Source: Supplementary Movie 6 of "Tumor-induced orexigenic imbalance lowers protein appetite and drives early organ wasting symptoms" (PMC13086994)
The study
The authors use adult flies with gut tumours to ask how factors secreted by the tumour act on feeding-related neurons in the brain. Two such factors are ImpL2 (an insulin antagonist) and upd3 (an inflammatory cytokine). NPF is a neuropeptide related to mammalian NPY.

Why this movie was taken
It is one of a set of ex vivo tests on dissected male brains. NPF neurons express the calcium sensor GCaMP7b (NPF-Gal4; brighter when calcium rises), shown colour-coded for intensity; the colour scale is not given. The movie is labelled as a P1 neuron, a dorsal median NPF neuron. Hemolymph (fly blood) from tumour-free males overexpressing both ImpL2 and upd3 in muscle for 4 days (mef2TS>ImpL2+upd3) is added to the bath after more than 10 imaging rounds; the exact frame is not stated. Each frame is a maximum projection of 5 planes 2 µm apart, about 5 s per frame. Single panel, with no printed clock or scale bar.

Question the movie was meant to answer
Does the calcium signal of the P1 neuron change after this hemolymph is added, and if so how and when?

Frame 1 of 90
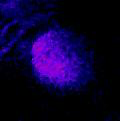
The cell body of a single P1 neuron, one of the dorsal median NPF neurons, sits at rest in a dissected brain, before any hemolymph is added. NPF is a neuropeptide that, in other fly work, promotes feeding and conveys internal state. Insect neurons of this kind keep their cell bodies at the brain surface and send a neurite into the neuropil. Calcium in the cell body therefore reports firing only indirectly, through voltage-gated entry as depolarization spreads back, and can also come from receptor-driven release from internal stores.

Hemolymph carrying muscle-derived ImpL2 and upd3 will test whether circulating factors can change this activity without a tumour, gut or feeding. ImpL2 could bind insulin-like peptides, while upd3 could act through Domeless and JAK/STAT, on P1 itself or on cells upstream; the hemolymph also contains other molecules.

For now GCaMP7b gives a modest signal across the soma, somewhat stronger on one side, with fainter strands nearby that are probably NPF neurites. GCaMP7b is fairly bright even at low calcium, so this suggests a viable, reporter-filled cell near baseline, although one frame cannot exclude ongoing activity. The unevenness may reflect cell thickness or a nucleus with less reporter rather than local calcium differences.

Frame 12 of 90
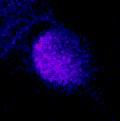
The P1 neuron's calcium signal slides down during this first stretch of about 55 s, with no burst or upward step in its soma. GCaMP7b falls about 1% per round and ends roughly 11% below its starting level, a steady trend rather than flicker. Its brighter and dimmer sides fall in proportion, and the strongest patch stays at the same edge of the cell, which fits thicker cytoplasm beside the nucleus better than a moving calcium signal.

The neighbouring strands hold until about frame 7 and then drop by about a quarter, so soma and strands do not fade on one common course. Bleaching, a small focus or position shift, and tonic calcium settling after dissection could each contribute.

At about 5 s per frame, single spikes would be missed, so sparse firing remains possible. Hemolymph goes in only after more than 10 rounds, so nearly all of this slide is baseline and cannot be a response to ImpL2 or upd3.

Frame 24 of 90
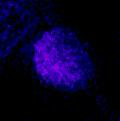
The P1 neuron loses calcium signal faster just after the baseline rounds and then steadies at a lower level. GCaMP7b in its soma falls about 2.5% per round from frame 11 to about frame 15 (roughly 50-70 s), twice the baseline rate, then slows sharply and ends about 23% below its start at 115 s. Both sides of the soma fall together, so the whole cell changes and not one compartment.

The timing fits hemolymph reaching the bath at about round 11, although the exact frame is not stated. The other five P1 recordings of this set also drop at about this time, including both with control hemolymph. This first dip therefore probably reflects the addition itself, such as dilution, ions or a small movement, and need not report ImpL2 or upd3.

The neighbouring strands also keep falling until about frame 16 and then hold. The edge patch flickers but recurs at the same place, which suits reporter-rich cytoplasm seen through noise. There is no excitation, and whether P1 recovers from this dip will be more telling than the dip itself.

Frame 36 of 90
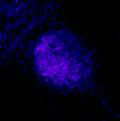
The P1 neuron does not recover from its early drop; its calcium signal keeps sinking slowly through about 175 s. GCaMP7b in the soma loses about another 0.5% per round, reaching roughly 31% below its starting level, with no transient or upward step. The brighter and dimmer sides decline in proportion, which points to a change of the whole soma.

The neighbouring strands have stopped falling and stay level while the soma continues down. Uniform bleaching should dim both, so it explains this stretch less well, although the strands lie close to the display floor. A fall in tonic calcium entry, through less firing or less excitatory input, would look like this; a small position shift, as the soma slowly moves sideways, could add to it.

The small patch at the stronger edge comes and goes without spreading, so it does not report a calcium wave. If the ImpL2- and upd3-rich hemolymph has reached P1, it has not excited the neuron, and a gradual inhibitory effect is possible.

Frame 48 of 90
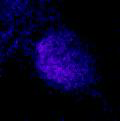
The P1 neuron's calcium signal continues to fall, more slowly, through about 235 s. GCaMP7b in the soma loses about 0.3% per round and reaches roughly 34% below its starting level, with no transient and no sign of recovery.

That lack of recovery is the informative part. In the two P1 recordings with control hemolymph, the neuron also dips early but is back above its baseline by this time. The cell here instead stays low, as would be expected if the ImpL2- and upd3-rich hemolymph inhibits P1 or withholds the drive that restores control cells. One cell per condition makes this suggestive only. Strong bleaching in all preparations is unlikely, since control cells rise under repeated imaging.

The patch at the stronger edge brightens around frame 40 and settles back without spreading, again fitting reporter-rich cytoplasm. A faint process, probably P1's own neurite, shows intermittently at the opposite pole, too near background to report activity. JAK/STAT-driven transcription would hardly act within minutes, so any effect this fast would need a quicker route.

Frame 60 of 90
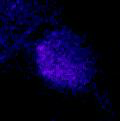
The P1 neuron stays in its lowered calcium state through about 295 s, still edging down by about 0.2% per round, to roughly 36% below its starting level. GCaMP7b in the soma shows neither a transient nor a rebound. The decline has slowed greatly, as if calcium were nearing a new steady level or the lowest the reporter can show. The stronger side keeps its pattern, so nothing suggests calcium spreading through the cell.

The faint process at the opposite pole recurs in nearly the same place and is, on average, a little clearer than at the start, although the soma has dimmed. This strengthens its reading as P1's own neurite and argues against bleaching alone, but a slight position or focus shift is enough to explain it.

The ImpL2- and upd3-rich hemolymph has probably been present for about four minutes, judging from the faster drop near round 11, and it has not driven excitation. Sustained inhibition fits the trace better than indifference, because P1 cells given control hemolymph have risen above baseline by this time.

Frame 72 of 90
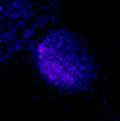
The P1 neuron remains in its low calcium state through about 355 s, with its decline almost spent. GCaMP7b in the soma averages only about 2% of its starting level less than in the previous minute and lies about 38-39% below the start by frame 72, with no transient and no rebound. The edge patch weakens around frame 68 and is compact and brighter again at frame 72, but the rest of the cell does not follow, so this is not a calcium rise of the whole neuron. The process at the opposite pole has nearly faded into background, which at this signal level says nothing about its activity.

If the hemolymph went in near round 11, P1 has had about five minutes of exposure, enough for control cells in the same set to have recovered and overshot their baseline. A guess that fits is that ImpL2 binds insulin-like peptides released within the brain and removes a tonic drive, while upd3 adds a second brake directly or through other cells. The trace cannot separate lower firing in P1 itself from lower input to it.

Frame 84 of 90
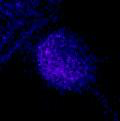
The P1 neuron stays at its lowered calcium level through about 415 s, roughly 40% below its start, with no transient and no rebound. GCaMP7b in the soma averages only slightly lower than in the previous minute, so the cell has nearly reached a plateau, and the stronger side keeps its broad pattern. The compact edge patch disperses by frame 74, and the brightest points then appear at different places within that side; the broad asymmetry is stable, while small peaks are mostly noise.

The process at the opposite pole returns, clearest around frame 82, where it leaves the soma as a continuous thin strand. This supports a neurite of P1, but without a matching rise in the soma, a small focus or position change explains its return better than activity.

About six minutes of hemolymph exposure are likely by now. The trace argues against excitation by ImpL2, upd3 or their companions and is compatible with lasting suppression. However, nothing in this movie shows that this cell could still respond to a known stimulus, so injury or rundown of the cell remains an alternative.

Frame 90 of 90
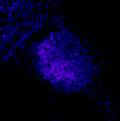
The P1 neuron ends the recording, at about 445 s, near its lowest calcium level, roughly 42% below its start. GCaMP7b in the soma lifts by a few percent around frames 85-86, on the stronger side of the cell, then sinks again by frames 88-90; a blip this small and brief is close to the usual flicker and is no recovery. The signal repeatedly forms a broad crescent around a dimmer region, probably reporter-rich cytoplasm beside the nucleus. The neurite is continuous around frame 86 and then breaks into faint pieces, with no lasting change in the soma.

Over the whole movie, P1 is never excited: its signal slides during baseline, drops faster just after round 10, then sinks to a low plateau and stays there. Cells given control hemolymph dip and then rise above baseline, so the missing rebound is the best sign that ImpL2 plus upd3 suppresses P1, directly or through its inputs. The slide before addition shows that something else, such as bleaching, drift or settling of the cell, also contributes, and one cell without a positive control cannot settle how much.

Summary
P1 is a dorsal median NPF neuron in an isolated brain. GCaMP7b in its cell body reports tonic calcium entry and large depolarizations indirectly, and at 5 s per frame it misses single spikes. Bath hemolymph carrying ImpL2 and upd3 could act on P1 directly or through other brain cells.

P1 showed a sustained fall and no rise. Its soma signal slid about 1% per round during baseline, fell about twice as fast from frame 11 to about frame 15 (50-70 s), then declined ever more slowly: about 23% below its start at frame 24 (115 s), 34% at frame 48 (235 s), 36% at frame 60 and 42% at frame 90 (445 s). There was no transient, oscillation or rebound. Both sides of the soma fell in proportion, so this was a change of the whole cell body. Percentages come from the displayed intensity and are approximate.

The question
Yes: P1's calcium signal goes down and stays down. The faster drop near round 11 probably marks the addition, whose frame is not stated. That dip alone is not specific, because all six P1 recordings of the set dip at about this time. What follows separates them. Relative to the first ten rounds, the two control-hemolymph cells recover and end about 20% and 43% above baseline; upd3 alone ends about 50% above and ImpL2 alone about 8% below, after a partial recovery. ImpL2 plus upd3 stays about 38% below, like tumour (Yki-act) hemolymph at about 41% below. The likeliest reading is that the two factors together suppress P1 or block its recovery. Excitation is excluded unless the hemolymph failed to reach the cell.

Each condition is one cell, and this cell was already sliding before addition, so part of the fall is not a hemolymph effect. The movie alone cannot say whether P1 itself or its inputs are inhibited. More cells, marked addition times, a recording without addition and a final known stimulus would decide.

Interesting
1. The missing rebound, more than the dip, distinguishes this cell. Control cells first dip and then overshoot, suggesting that normal hemolymph excites P1 or supplies something it needs. I am fairly sure of the difference, unsure of its cause. Mixing control with ImpL2-upd3 hemolymph would test whether an active brake overrides this drive.

2. ImpL2 or upd3 alone does not hold P1 down to the end, but the pair does, suggesting cooperation. I am only moderately confident, with one cell each. Removing the insulin receptor or Domeless from NPF neurons would test whether both signals converge on P1.

3. P1's soma keeps dimming after the neighbouring strands level off near frame 16, while a thin process at the opposite pole, probably its neurite, becomes slightly clearer. Uniform bleaching fits this poorly; a soma-specific calcium fall or the slow sideways shift of the cell fits better. I am moderately confident. A calcium-insensitive red reporter would separate these.

